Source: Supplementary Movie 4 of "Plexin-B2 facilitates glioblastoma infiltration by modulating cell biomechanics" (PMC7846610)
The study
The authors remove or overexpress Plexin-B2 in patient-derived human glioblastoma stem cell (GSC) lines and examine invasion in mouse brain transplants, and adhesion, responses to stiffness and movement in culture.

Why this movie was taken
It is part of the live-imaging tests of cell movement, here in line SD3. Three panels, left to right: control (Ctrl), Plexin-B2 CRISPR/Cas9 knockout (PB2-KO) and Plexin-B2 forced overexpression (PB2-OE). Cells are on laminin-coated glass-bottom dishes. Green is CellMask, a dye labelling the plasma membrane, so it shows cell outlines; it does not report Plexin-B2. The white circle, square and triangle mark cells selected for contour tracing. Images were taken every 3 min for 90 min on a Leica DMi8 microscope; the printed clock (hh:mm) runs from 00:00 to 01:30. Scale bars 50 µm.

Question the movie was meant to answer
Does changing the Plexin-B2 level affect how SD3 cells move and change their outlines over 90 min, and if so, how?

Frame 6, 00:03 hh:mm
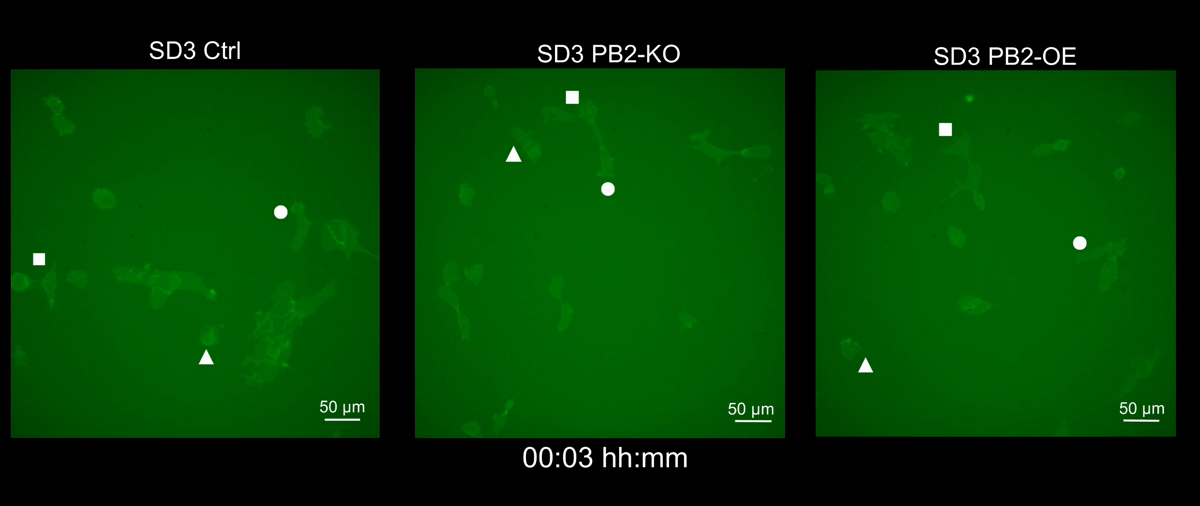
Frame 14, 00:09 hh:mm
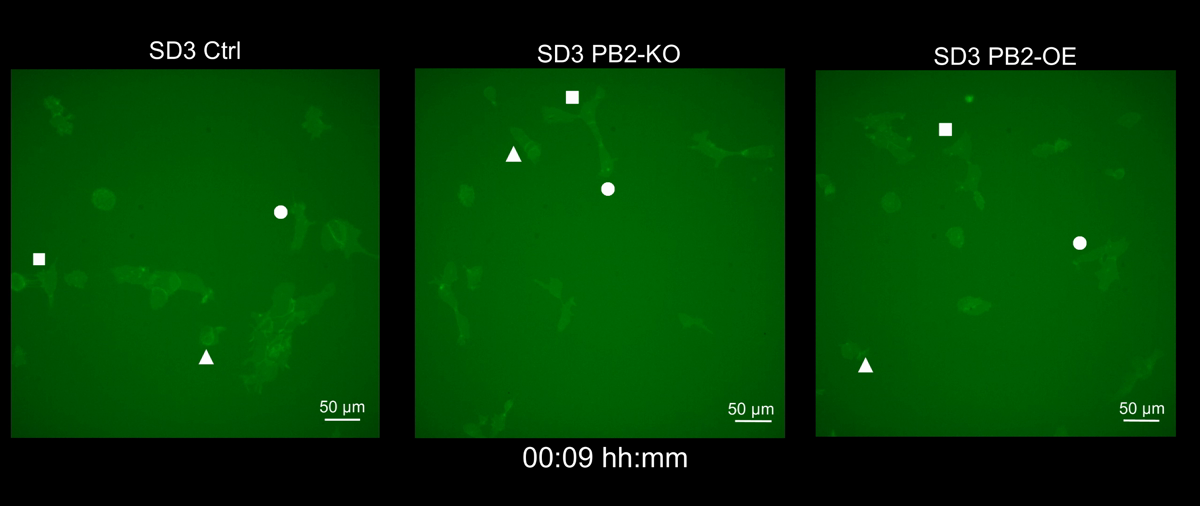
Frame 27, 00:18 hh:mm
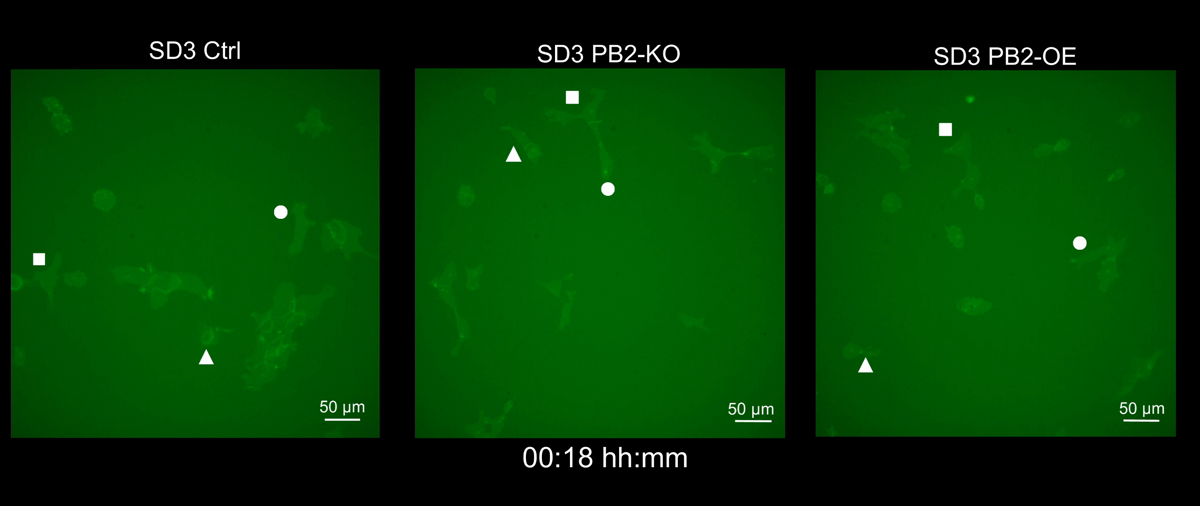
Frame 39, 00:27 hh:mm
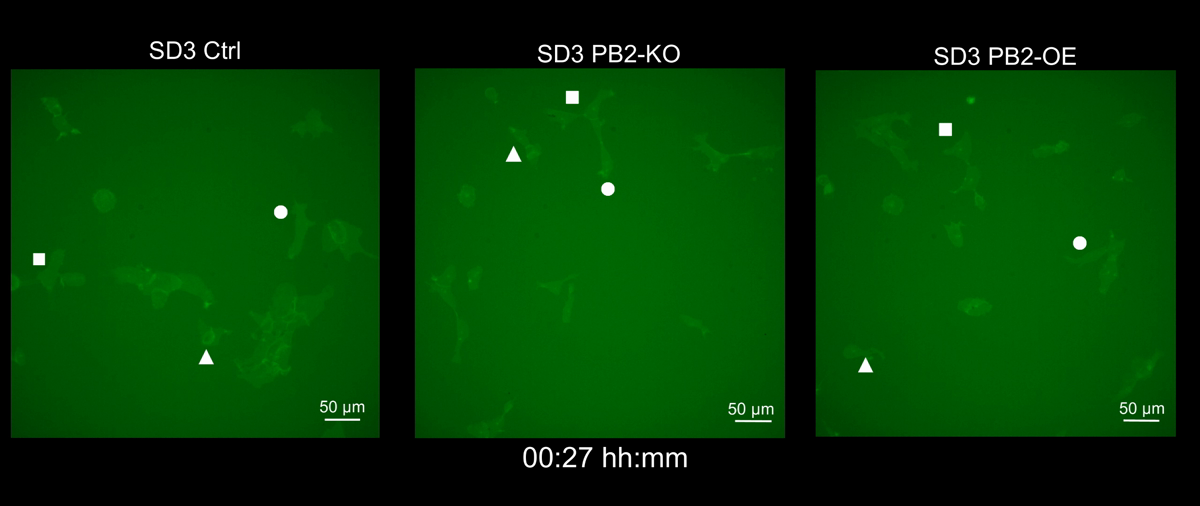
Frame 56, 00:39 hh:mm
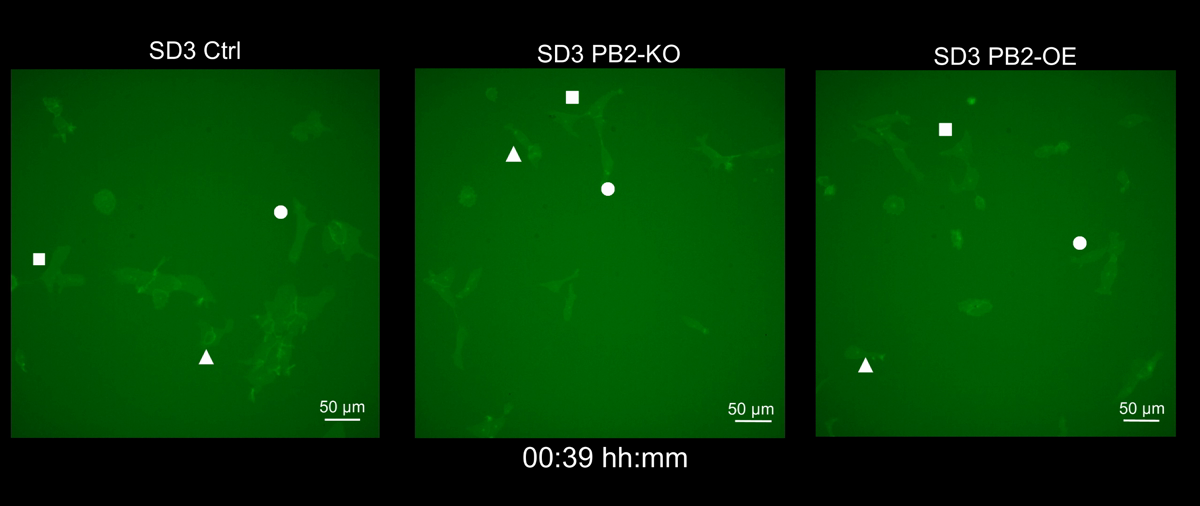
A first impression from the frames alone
A cell-cell contact fires protrusions repeatedly, at possibly regular intervals. Seen: projections rise and collapse at the same contact. Small ones appear near 00:03 and 00:18. Long ones stand at about 00:36-00:39 and 00:57, with bright residual folds between. After 01:06 the focus persists as a spot with only small outgrowths (about 01:15 and 01:27). The larger events lie about 15-21 min apart, then weaken. Inference: the contact may hold an excitable actin focus with a slow recovery phase, rather than producing random ruffles. Known: excitable Rac/actin and Rho systems can give repeated pulses, though usually faster ones. With so few events and 3 min sampling, periodicity is only suggested.

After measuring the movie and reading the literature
Recurrent ruffling beside a contact; timing unproven
In one pair of touching control glioblastoma cells, the nearby edge put out and withdrew about six protrusions in 90 minutes, two of them long, but from shifting spots, a free tip in the same chain was as active, and a regular beat could not be shown.

What failed comes first. A fixed focus, a regular beat and a special role for the contact were each tested as far as this movie allows, and none was established. Actin and Rac or Rho were not imaged, so mechanism is untested.

What is seen concerns one contact between two control SD3 cells. The file holds 31 distinct images at 3 min spacing. Near the upper end of the seam the margin rises about 10 um at 3 and 18 min, 24 um at 36 min, 27 um at 54 min and 9-11 um at 69, 75 and 87 min, with smaller rises at 12 and 27 min. Bright membrane is left after the long ones collapse; brightness and height move oppositely (r = -0.68). The second long one is already up at 54 min.

The origin moves. The seam stays at about x 151-158 px, while early events lie to its left on the left cell's margin, the 36 min spike continues the seam, and the 54-63 min sheet lies on the right. Which cell makes each is my reading of a membrane dye.

There is moderate clustering. At one setting 6 of 6 upper-edge events fell in 23 of 88 px, but over 36 settings clustering was significant in 23 and not in 13. The next contact in the chain had 0 or 1 event per setting. Against a contact effect, the chain's free tip had a median of 8 events per setting, the contact region 6.

The rhythm is weak. One setting gives 3, 18, 36, 54, 69 and 90 min (p = 0.0036). Only 14 of 34 settings reach p below 0.05, and it is 1 of 40 sites in two movies, about 0.14 after correction. Autocorrelation finds no period but would miss a weak one. Six events cannot settle it.

Recurring sites also occur in knockout, overexpressing and SD2 cells, though I did not sort them by contact and some are moving cells.

The source paper shows this movie only in Supplementary Fig. 6e, which contours other cells. Lamellipodia that form and collapse every 10-18 min through noisy excitability are published (PMC3914813), as are small intermittent lamellipodia at endothelial junctions (PMC7815704). What remains new is a single example beside a glioblastoma contact.

Verdict: ordinary recurrent ruffling near one contact; periodicity and a contact-held excitable focus remain unproven.

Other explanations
1) Contact-held excitable focus with a 15-18 min recovery: about 7%. For: five gaps of 15-21 min at one setting. Against: median p 0.07 over settings, about 0.14 after 40-site correction, no autocorrelation peak, shifting sites. Decisive tests (actin and Rac/Rho reporters, 10-20 s sampling, longer recording, many contacts) cannot be run here.
2) Noisy excitable lamellipodia with no contact-specific clock: a possible mechanism of the best explanation, not separable from other protrusion-retraction models here.
3) Junction-associated intermittent lamellipodia or seam repair: about 10%. For: both ends of the seam were bright (lower end 12-48 min). Against: up to 27 um into free space rather than 1-5 um overlaps; no cadherin label.
4) Artefact: under 3% for the protrusions (duplicates removed, drift small). The apparent rhythm can arise from threshold choice and few events.

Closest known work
Nearest, opened: PMC3914813, Formation of Transient Lamellipodia. Whole-lamellipodium generation and collapse repeat about every 10-12 min, about 18 min with myosin inhibited; modelled as noisy excitability that can be irregular or near-regular. Same: repeated rise and collapse on this timescale, so slow repeats are not unusual. Differs: epithelial edge, 5-14 um, no contact. Left as new: only one example beside a glioblastoma stem-cell contact.
PMC7815704 (opened): endothelial junction-associated intermittent lamellipodia, 1-5 um, about 5 min, overlapping the neighbour. Same: intermittent protrusions at contacts; differs in size and cell type.
PMC11378911 (opened): excitable, pulsatile Rho in edge retractions of endothelial cells; has reporters, not a contact focus.
PMC4466685 (opened): Sema4C/Plexin-B2 induces ruffles in glioma cells, fixed images, no recurrence.
PMC10937189 (opened by keyword): N-cadherin in pediatric glioma; passages seen do not describe recurrent protrusions.
PMC10724141, PMC8942371, PMC7380942: abstracts only, Rac/Rho in protrusion-retraction.

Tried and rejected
Phase-correlation drift test, uninformative; replaced by tracking the second contact. Two segmentation scripts failed with code errors. Autocorrelation with AR(1), shuffle and synthetic positive control: no period found, weak ones undetectable. Gap regularity over 34 settings and 40 sites: not robust. Localisation over 36 settings: significant in 23, failed in 13, so my earlier single-setting p = 0.006 is narrowed. My earlier statement that the second contact shows no events is narrowed to 0 or 1 per setting. Shared rhythm with other sites: r = 0.13 with the lower seam end, -0.22 with the right tip. Hot spots viewed: some are moving cells, some lie beside drawn markers, so counts are upper bounds and genotype differences are not interpreted.

